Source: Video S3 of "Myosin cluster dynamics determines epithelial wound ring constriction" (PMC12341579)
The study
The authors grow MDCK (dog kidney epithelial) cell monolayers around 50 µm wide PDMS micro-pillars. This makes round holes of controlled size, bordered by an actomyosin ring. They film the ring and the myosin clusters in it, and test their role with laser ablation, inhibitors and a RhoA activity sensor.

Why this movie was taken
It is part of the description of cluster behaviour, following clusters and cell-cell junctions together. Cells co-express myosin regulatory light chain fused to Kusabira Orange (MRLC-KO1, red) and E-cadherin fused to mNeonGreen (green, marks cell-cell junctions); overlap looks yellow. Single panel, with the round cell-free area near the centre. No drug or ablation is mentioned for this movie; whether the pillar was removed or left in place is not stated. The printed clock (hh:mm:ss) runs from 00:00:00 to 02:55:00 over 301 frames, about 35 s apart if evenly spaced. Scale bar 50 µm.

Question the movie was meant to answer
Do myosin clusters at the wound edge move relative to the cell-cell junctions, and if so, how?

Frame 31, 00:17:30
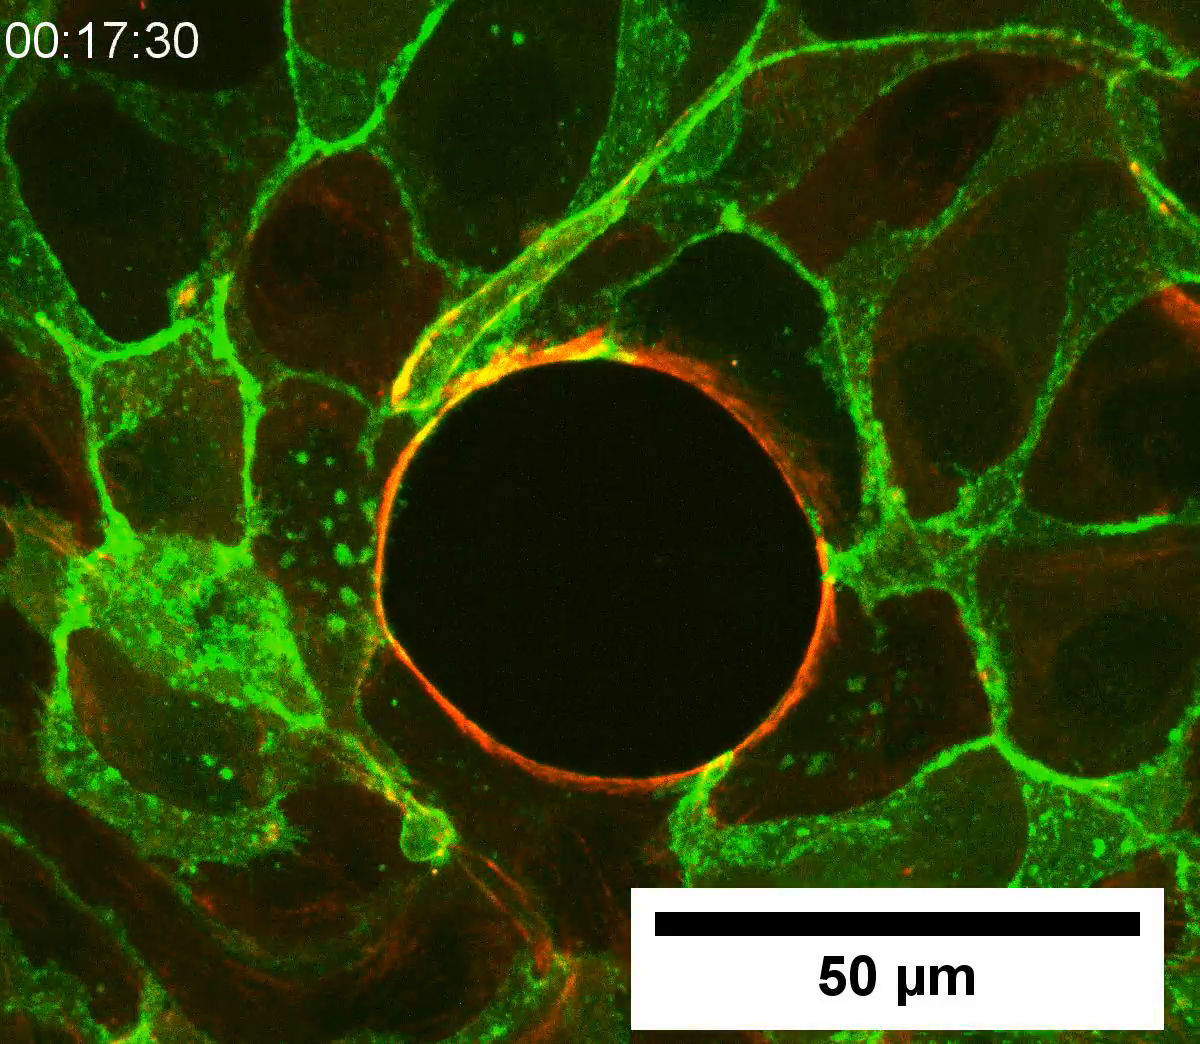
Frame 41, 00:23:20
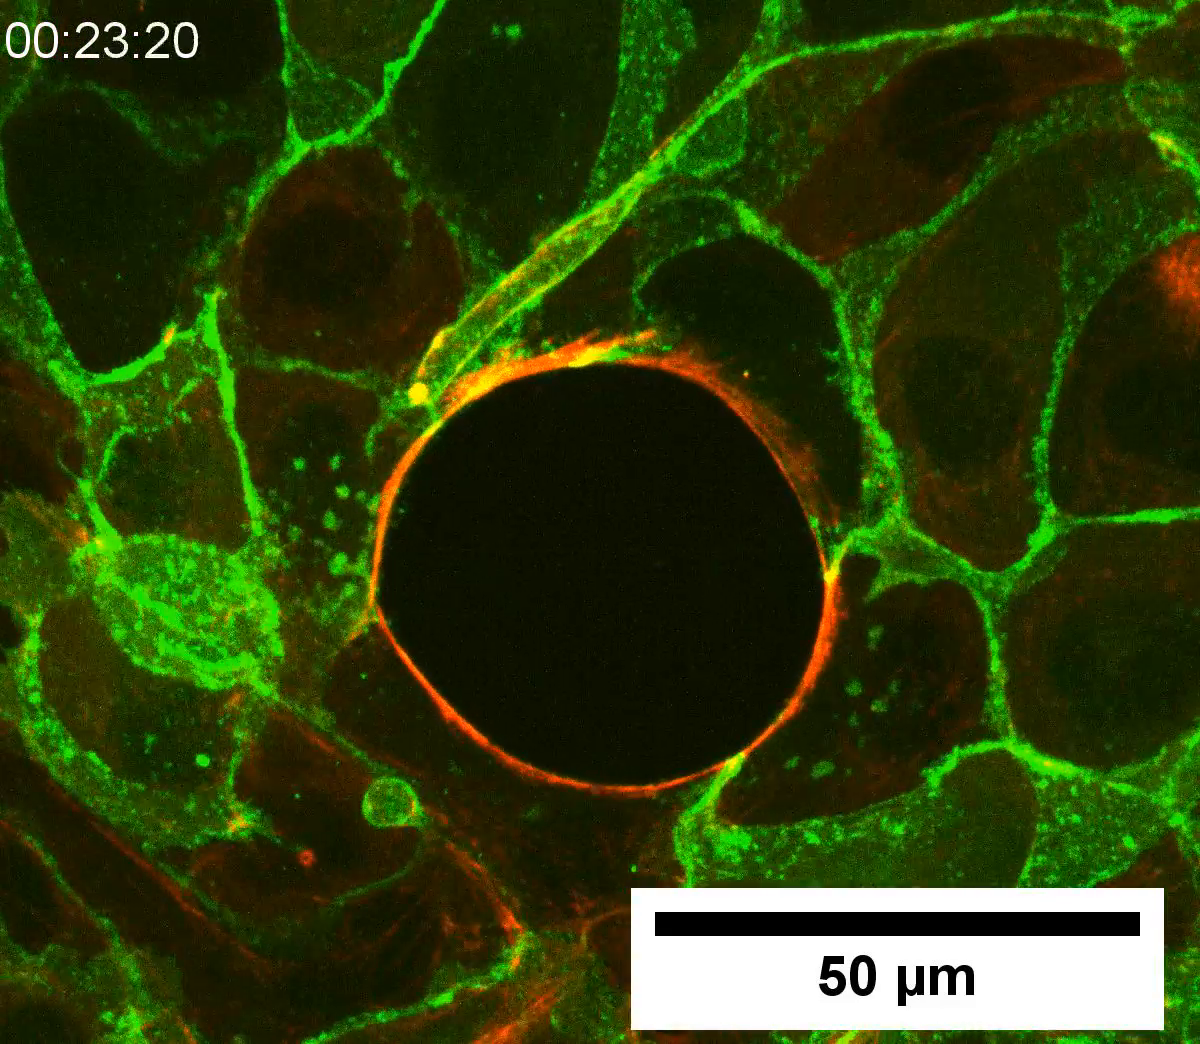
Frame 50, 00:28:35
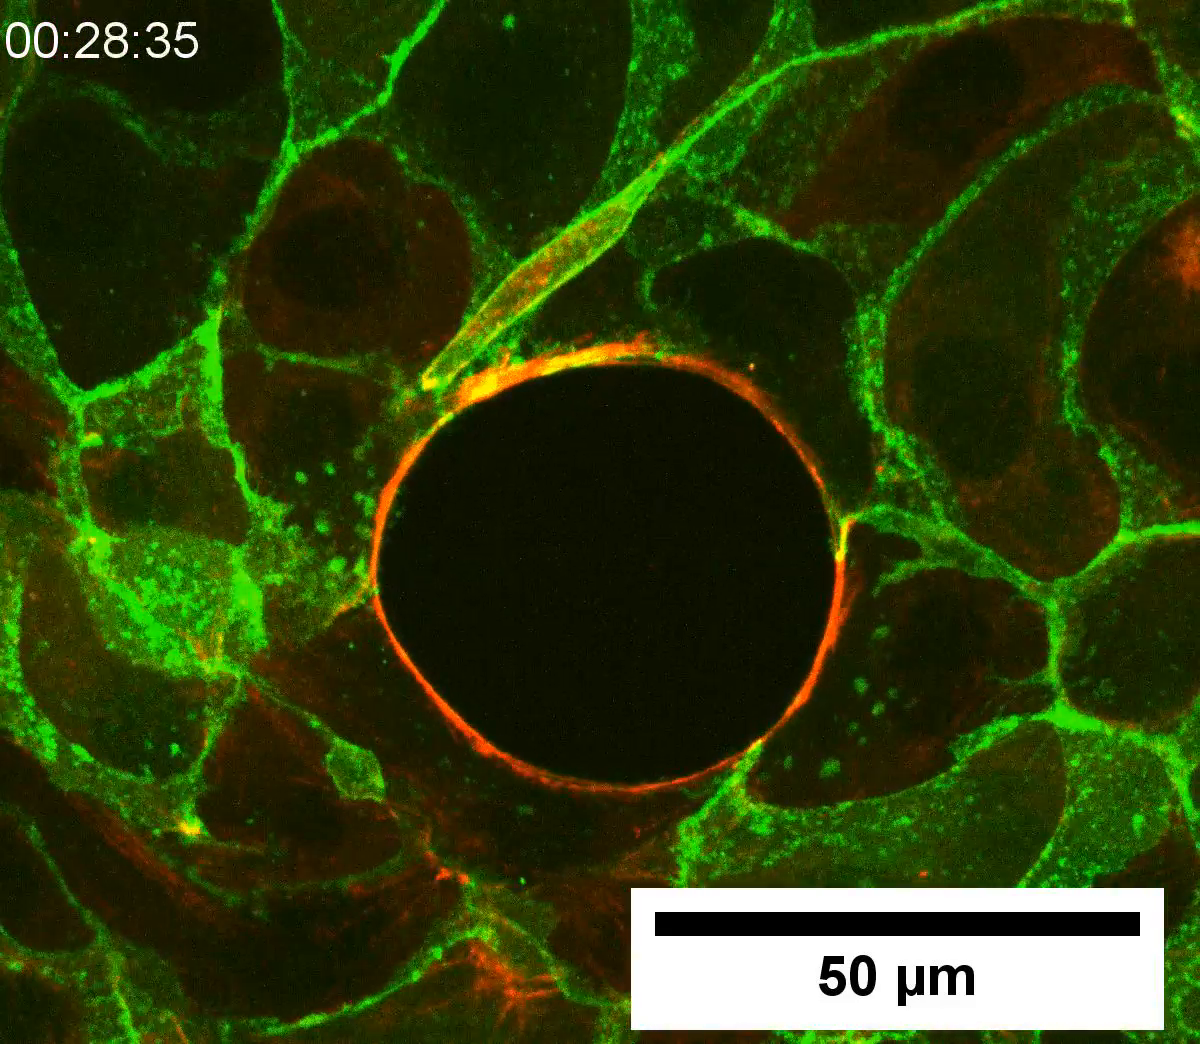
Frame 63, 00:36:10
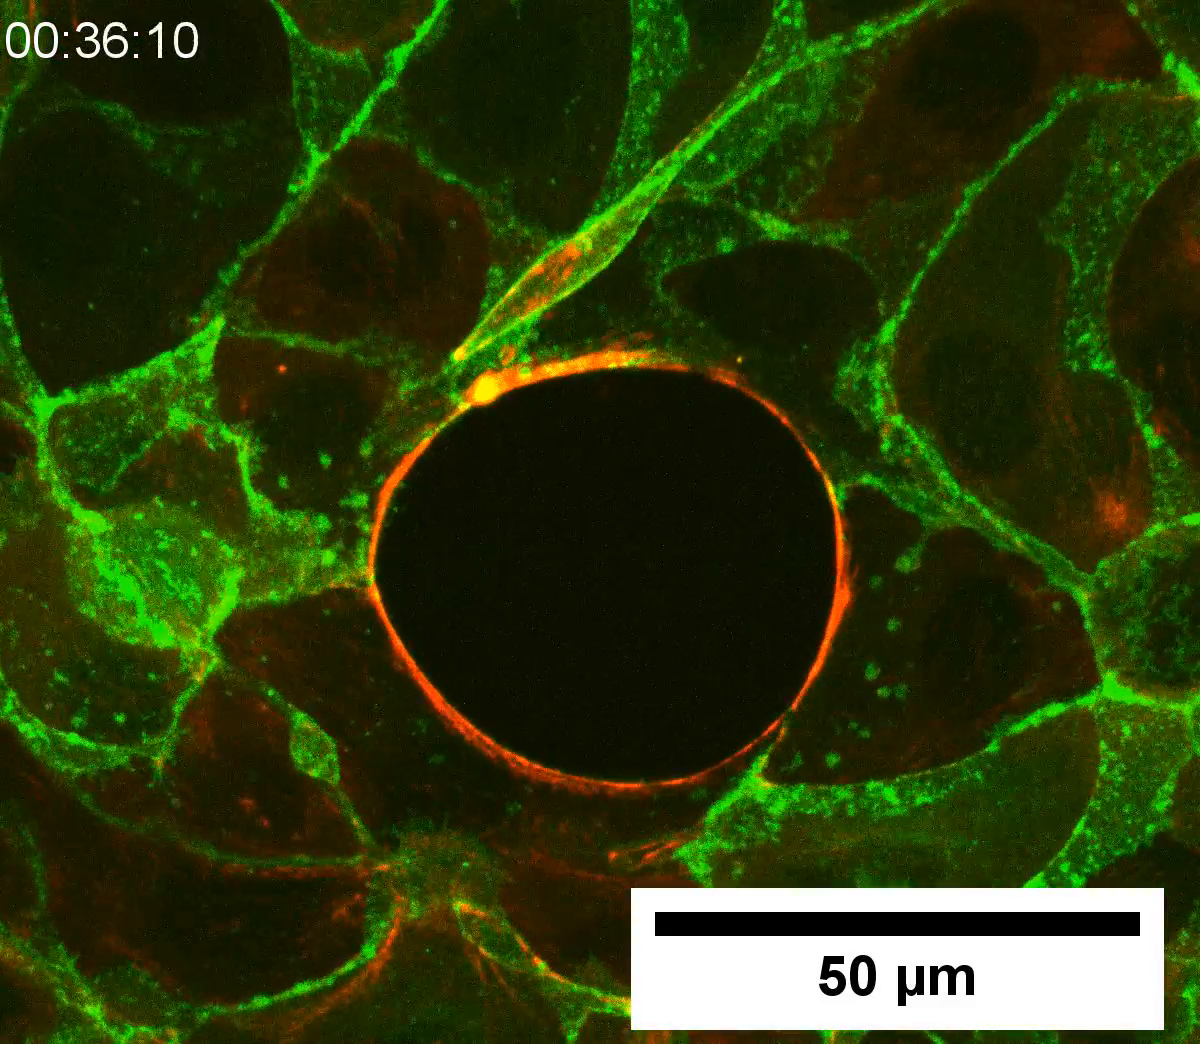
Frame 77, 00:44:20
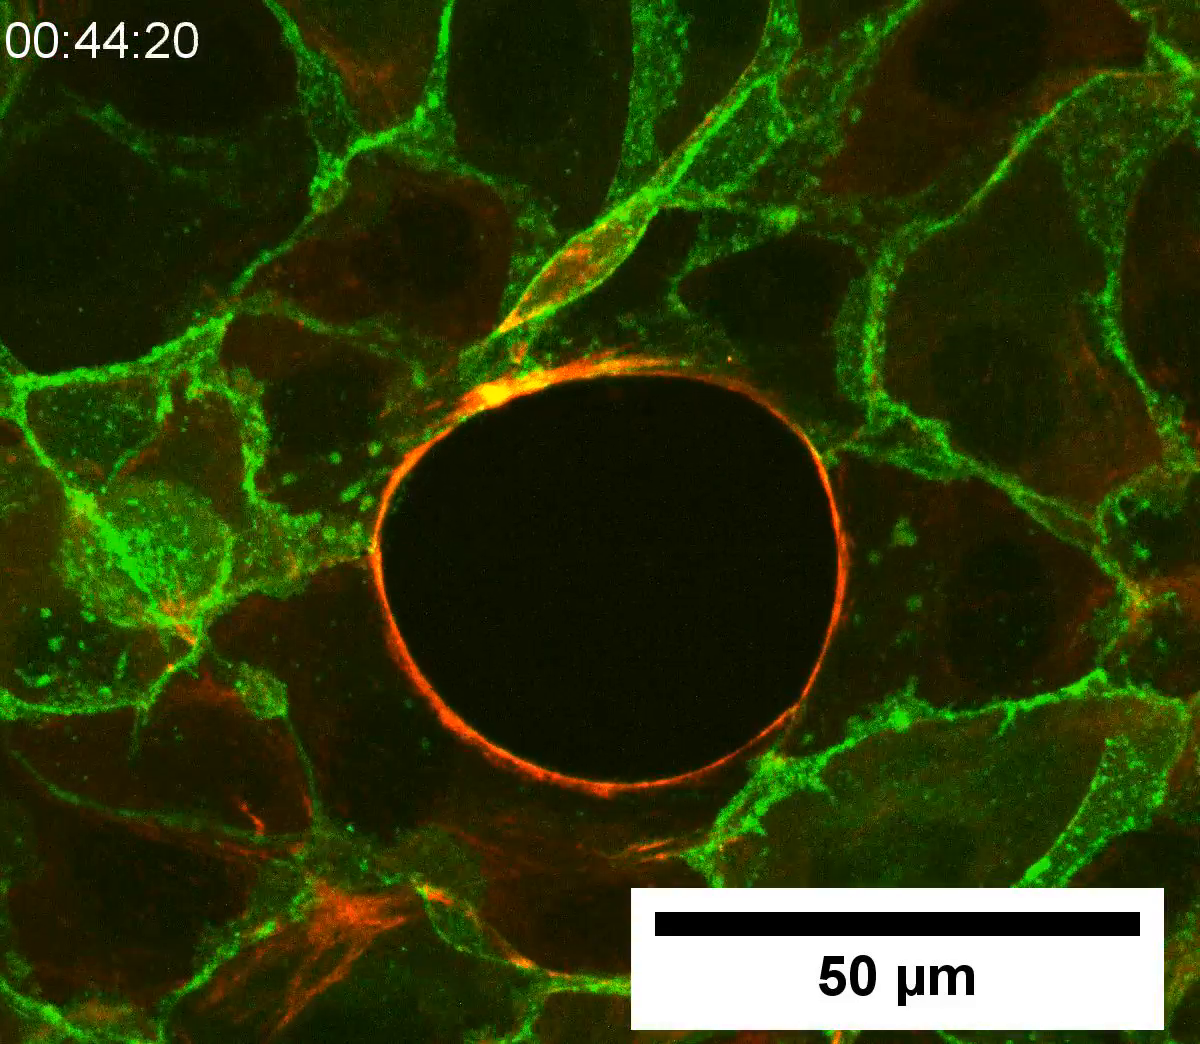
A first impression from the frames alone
A compact myosin-E-cadherin spot forms at the tip before each of two slender cells withdraws. Seen: the early strip's tip condenses into a compact overlapping spot (about frames 35-43), and the strip then retracts over the following hour. The later sliver's tip also becomes a compact overlapping spot (about frames 254-275), and its retraction speeds up afterwards while a single contact lengthens behind it. Inference: tip condensation may be the step that detaches a cell end and starts zippering of its neighbours. Two cases only, and tip overlap could partly come from the cell being narrow.

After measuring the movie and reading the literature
Adhesion–motor spots at two withdrawing cell tips
Near one round wound in a cell sheet, two of three measured slender cell ends showed a compact spot of the motor protein myosin and the adhesion protein E-cadherin while they were already withdrawing, so the spot does not come before withdrawal and is not shown to cause it.

The causal idea, that condensation of a tip spot detaches a cell end and starts zippering, could not be tested by perturbation, and the one available check went against it. A tapered cell at lower left withdraws over frames 29-48 and leaves a single contact with no myosin spot: red at its tip peaks at 70-96 against about 250 in the other two. Its tip was picked by eye and it may express little MRLC-KO1. So a compact spot was found in 2 of 3 measured ends, in one movie.

The spots themselves are there. In the late case, a hairpin of myosin lining a narrow sliver closes into a round body around frames 250-254. Tip E-cadherin rises with it, by 1.7-fold at the peak and by 1.7- to 3-fold in a 1.65 um disc depending on which earlier frames serve as baseline, while whole-field and cable green stay nearly steady. Overlap of two cortices in a narrow tip could supply about a doubling, so a true concentration is likely but not shown. Myosin can be described only by shape, because red is clipped. In the early strip, both channels are near their ceiling.

The stated order is not supported. The late tip already creeps at 0.05 um/min, accelerates to 0.43 as the spot forms, and to 1.4 from frame 274, slightly before the spot breaks up at 277-280, then slows to 0.7. The early strip withdraws at 0.34 um/min while the spot exists, then faster after frame 54; the spot dips at 50-53, but a smaller bright tip persists. A focus loss ending at frame 23 hides its prior state. Correlation between E-cadherin and speed is high at every lag and shows no order. Neither a trigger nor a clamp role follows from these two cases. Another yellow corner spot at lower left was seen but not measured.

No opened movie could repeat the test (two decoded movies were not viewed). In the parts read, the paper uses this cell line for ring clusters held between junctions and moving independently of the cell edge, and does not mention withdrawing tips. The nearest opened work is the Drosophila germband, where E-cadherin and Myosin II gather and disperse at sliding vertices and enrichment coincides with stabilisation. I read the spots as bunching of cortical and junctional material at a shrinking vertex, a new setting for a known kind of behaviour. Unclipped data, many tips and ablation of the spot would decide.

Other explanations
1) Geometry or optics: a narrow tip overlays two cortices in one blur (about 25%). For: a doubling is expected and the rise is 1.7-1.9x on two of three measures. Against: 3x over the f227-230 baseline; at f262 the spot sits clear of the legs.
2) Spot is a clamp whose break-up releases the tip (about 10%). For: early speed steps up at f54, just after the f50-53 dip. Against: late speed rises about ninefold with the spot intact, its fastest phase starts at f274 before break-up and then slows to 0.70; a smaller bright tip persists in the early case; the early step at f75-78 has no matching spot event.
3) Spot triggers detachment and zippering (first reader; about 7%). For: late speed rises at about f250 as the spot forms; the unmeasured corner spot may be another positive. Against: creep from about f206; early tip already moving; lower-left withdrawal without a spot. Caveat: that cell may carry little MRLC-KO1.
4) Focus, clipping or bleed-through create the spots (about 5%). Late spot has no focus event; the early one forms about 10 frames after refocus; cable green is stable. Clipping hides the true red dose, so bleed-through is not fully excluded.

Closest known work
Nearest opened: PMC6037471 (keyword passages). Drosophila germband vertices slide; E-cadherin and Myosin II accumulate and disperse at vertices, and peak enrichment coincides with interface-length stabilisation. Same: paired transient enrichment at a vertex during neighbour exchange. Different: fly embryo, tied to cell-area oscillation, no tapered MDCK cell end. Left as new: only the setting (tapered ends near an MDCK wound ring, two cases).
PMC9209458 (abstract opening only): junction contraction with myosin; Pak3 loss lowers E-cadherin at shortening junctions.
PMC8887740 (abstract opening only): model of apposed cortices uncoupling.
PMC12341579 (source, opened): ring clusters, not cell-tip spots. Five searches in all.

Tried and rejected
Integrated tip myosin over time: unusable because red is clipped. First late tip tracker jumped to a neighbouring structure at f209-215 and after f278; replaced by a kymograph edge. An early spot tracker drifted onto the ring cluster; discarded. Early tip spot becoming the big ring cluster: rejected, both are visible separately over f36-50. Lag correlation: uninformative, both signals trend. My own first claim that fastest withdrawal follows spot break-up in both cases: withdrawn, because the late fit break is at f274, before break-up, and the early bright tip persists. Checks failed and gave no data.

